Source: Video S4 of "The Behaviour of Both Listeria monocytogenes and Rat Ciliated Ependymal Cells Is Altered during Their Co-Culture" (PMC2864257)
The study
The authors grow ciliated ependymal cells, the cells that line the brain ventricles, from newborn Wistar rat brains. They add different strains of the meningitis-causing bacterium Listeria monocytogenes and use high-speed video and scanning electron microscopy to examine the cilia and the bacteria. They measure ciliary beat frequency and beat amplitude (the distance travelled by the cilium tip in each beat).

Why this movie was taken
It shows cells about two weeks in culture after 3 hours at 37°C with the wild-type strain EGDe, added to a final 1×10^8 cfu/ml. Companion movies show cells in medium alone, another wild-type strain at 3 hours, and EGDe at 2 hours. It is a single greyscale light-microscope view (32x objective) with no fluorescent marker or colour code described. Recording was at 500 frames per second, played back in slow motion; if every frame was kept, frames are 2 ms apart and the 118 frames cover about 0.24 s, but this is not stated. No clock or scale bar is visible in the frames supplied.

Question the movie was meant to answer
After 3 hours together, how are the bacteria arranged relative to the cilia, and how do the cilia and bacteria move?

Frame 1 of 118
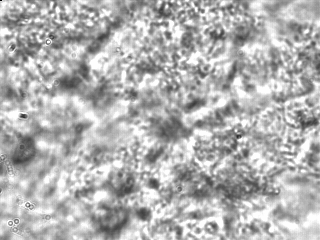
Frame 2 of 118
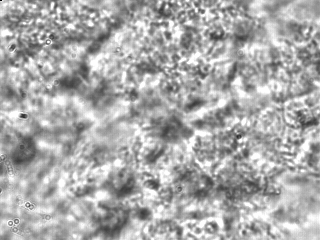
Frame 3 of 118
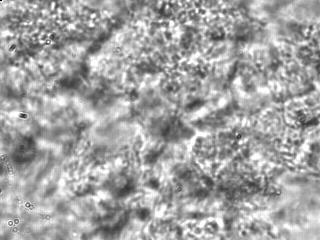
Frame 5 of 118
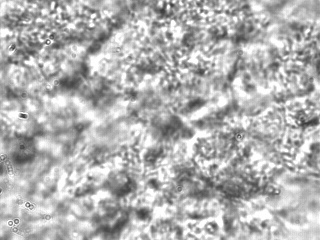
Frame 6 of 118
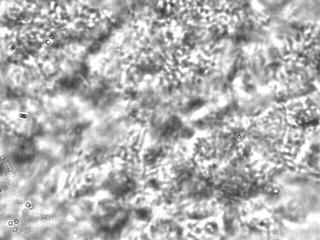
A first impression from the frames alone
Cilia beat faster after 3 hours with EGDe instead of failing. Shafts beside the central cell return about every 8 frames, and the notes give about 55 Hz as typical for the field. The same notes give about 30-35 Hz in medium alone and 45 Hz with EGDe at 2 hours. Epithelial injury would ordinarily be expected to slow or stop cilia. A fast beat in a crowded field suggests a stimulated or altered motor state. One possibility is calcium or ATP signalling after sublethal toxin exposure. Another is that a shorter stroke finishes sooner, so frequency rises as amplitude falls. Both are guesses. If the second holds, frequency alone would miss the damage. These are single fields, and temperature differences could produce the same trend.

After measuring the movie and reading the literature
Fast cilia with Listeria: one quick field
In this one clip the brain cilia beat about 56 times a second against about 31 in the control clip, but the paper's replicate averages (46 against 41, not marked as different) suggest that most of that gap comes from pairing one fast infected field with one slow control field, so it does not show that the bacteria speed cilia up.

The test that would decide this, repeated fields from matched wells at logged temperature, cannot be run: there is one movie per condition. What can be said is what these four fields show and how they sit against the paper's averages.

The cilia here do beat fast. The field centres on 56 Hz, and 297 of 300 tiles exceed the paper's control mean of 41 Hz. The flank of the central dark cell beats at 63 Hz, matching the reader's 'about every 8 frames'. Lamp flicker gives a clock: it repeats every five frames in all four movies, the 100 Hz expected from UK mains at 500 frames per second. The rhythm is not two crossings per beat, since almost no power lies at half the rate in brightness or signed motion.

The reader's order also holds: medium 31 Hz, 10403S 41 Hz, EGDe at two hours 44 Hz, EGDe at three hours 56 Hz, and again in equal short windows. The control is the weakest record, 27-36 Hz depending on method, but a 41 Hz rhythm planted in its background was recovered correctly, so its slowness is probably real.

The interpretation is not supported. The authors measured frequency in 5 to 11 experiments: 41±2 Hz in medium, 46±5 Hz with EGDe, with only C52, which slows cilia, marked different. Against these the EGDe movie is about two standard deviations fast and the control movie several slow. Pairing them turns 5 Hz into 25 Hz. Patches within the EGDe field span about 41 to 64 Hz, and ventricle cilia elsewhere are classed from below 30 to above 60 Hz. I infer field or culture variation; the cause was not tested.

Temperature may contribute, but about 1.2 Hz per degree cannot give 25 Hz within the stated 36.5-37.5°C. A shorter, quicker stroke finds no support across tiles (rho -0.09), though my measure is not tip amplitude. The authors considered that idea and concluded frequency was unchanged. Toxin signalling is untested; the related pneumolysin slows these cilia, and the PrfA mutant's 43±5 Hz is close to wild type.

Against my reading: the whole field is fast, and an uncorrected test on the printed means gives p from 0.09 to 0.009 depending on unstated group size. A rise of about 10% is not excluded. The nearest paper is the source itself. What remains is a caution: two of its videos do not represent its mean frequencies, although the S4 legend says 'normal'.

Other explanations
1. Two crossings counted per beat: half-frequency power is nearly absent in S4 in intensity and displacement. <2%.
2. Frame-rate difference between movies: common 100 Hz flicker. <2%.
3. Temperature: plausible contributor. Rat slices gave 27.7 Hz at 30°C and 36.4 Hz at 37°C, about 1.2 Hz/°C; 25 Hz would need about 20°C, while the authors state 36.5-37.5°C. No per-movie temperature, so untested. ~10% as main cause.
4. A shorter stroke finishes sooner: not supported by the one test I could run. Across S4 tiles frequency and displacement do not correlate (Spearman rho -0.09, p=0.13), and texture displacement was not smaller in S4 (1.74 px) than S1 (1.45 px). This proxy follows bacteria and defocus and underestimates large sweeps, so it neither refutes the idea nor contradicts Table 3. ~5%.
5. Calcium/ATP signalling after sublethal toxin exposure: untested. Adenosine/ATP signalling raises mouse ependymal frequency, though an earlier rat study cited there saw ATP lower it. The related toxin pneumolysin slows rat ependymal cilia to about 21 Hz. PrfA-mutant EGDe gave 43±5 against 46±5 Hz, no clear PrfA-dependent rise. 10403S lysate had no effect. ~10% that a modest real stimulation, by any route, exists.

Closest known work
Nearest: PMC2864257 (source, opened): same cultures, strain and time; replicate frequency not significantly changed. Left as new: only that its control and EGDe 3 h videos sit well below and above its own means.
PMC3607980 (opened): rat ependymal cilia 34-52 Hz; pneumolysin slows them. Same cell type, related toxin, opposite direction.
PMC3555703 (opened): rat ependymal cilia 27.7 Hz at 30°C, 36.4 Hz at 37°C; no bacteria.
PMC5651853 (opened): ventricle cilia in three classes, >60, 30-60 and <30 Hz, so unexposed ependyma can span this range; tissue, not culture.
PMC2791093 (opened): adenosine A2B/ATP raises mouse ependymal frequency from 11.4 Hz; no bacteria.
PMC3602288 (opened): pneumococci leave airway ciliary frequency unchanged for 3-4 h while clearance fails; different bacterium and tissue.
PMC3626944 (opened): ependymal frequency in control medium rises about 6-12% from baseline without treatment.
PMC7590254 (abstract from search only): influenza A virus enhances airway ciliary activity via TLR3.

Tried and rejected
Checked and set aside: lamp flicker (100 Hz, removed); frame-rate mismatch; overlay arrows (excluded); unequal record length; double counting; frequency-amplitude trade-off; spectral leakage making the control look slow (injection test).
Went against or weakened the reading: the whole S4 field is fast; uncorrected Welch p can fall below 0.05; S1 methods disagree, 27 to 36 Hz, with half-frequency ratio 0.28-0.30 in a 44-frame record; the S2 harmonic fit over all tiles falls to 37-40 Hz because quiet tiles drift. S4 is brighter and visibly defocused, so tip amplitude could not be measured.

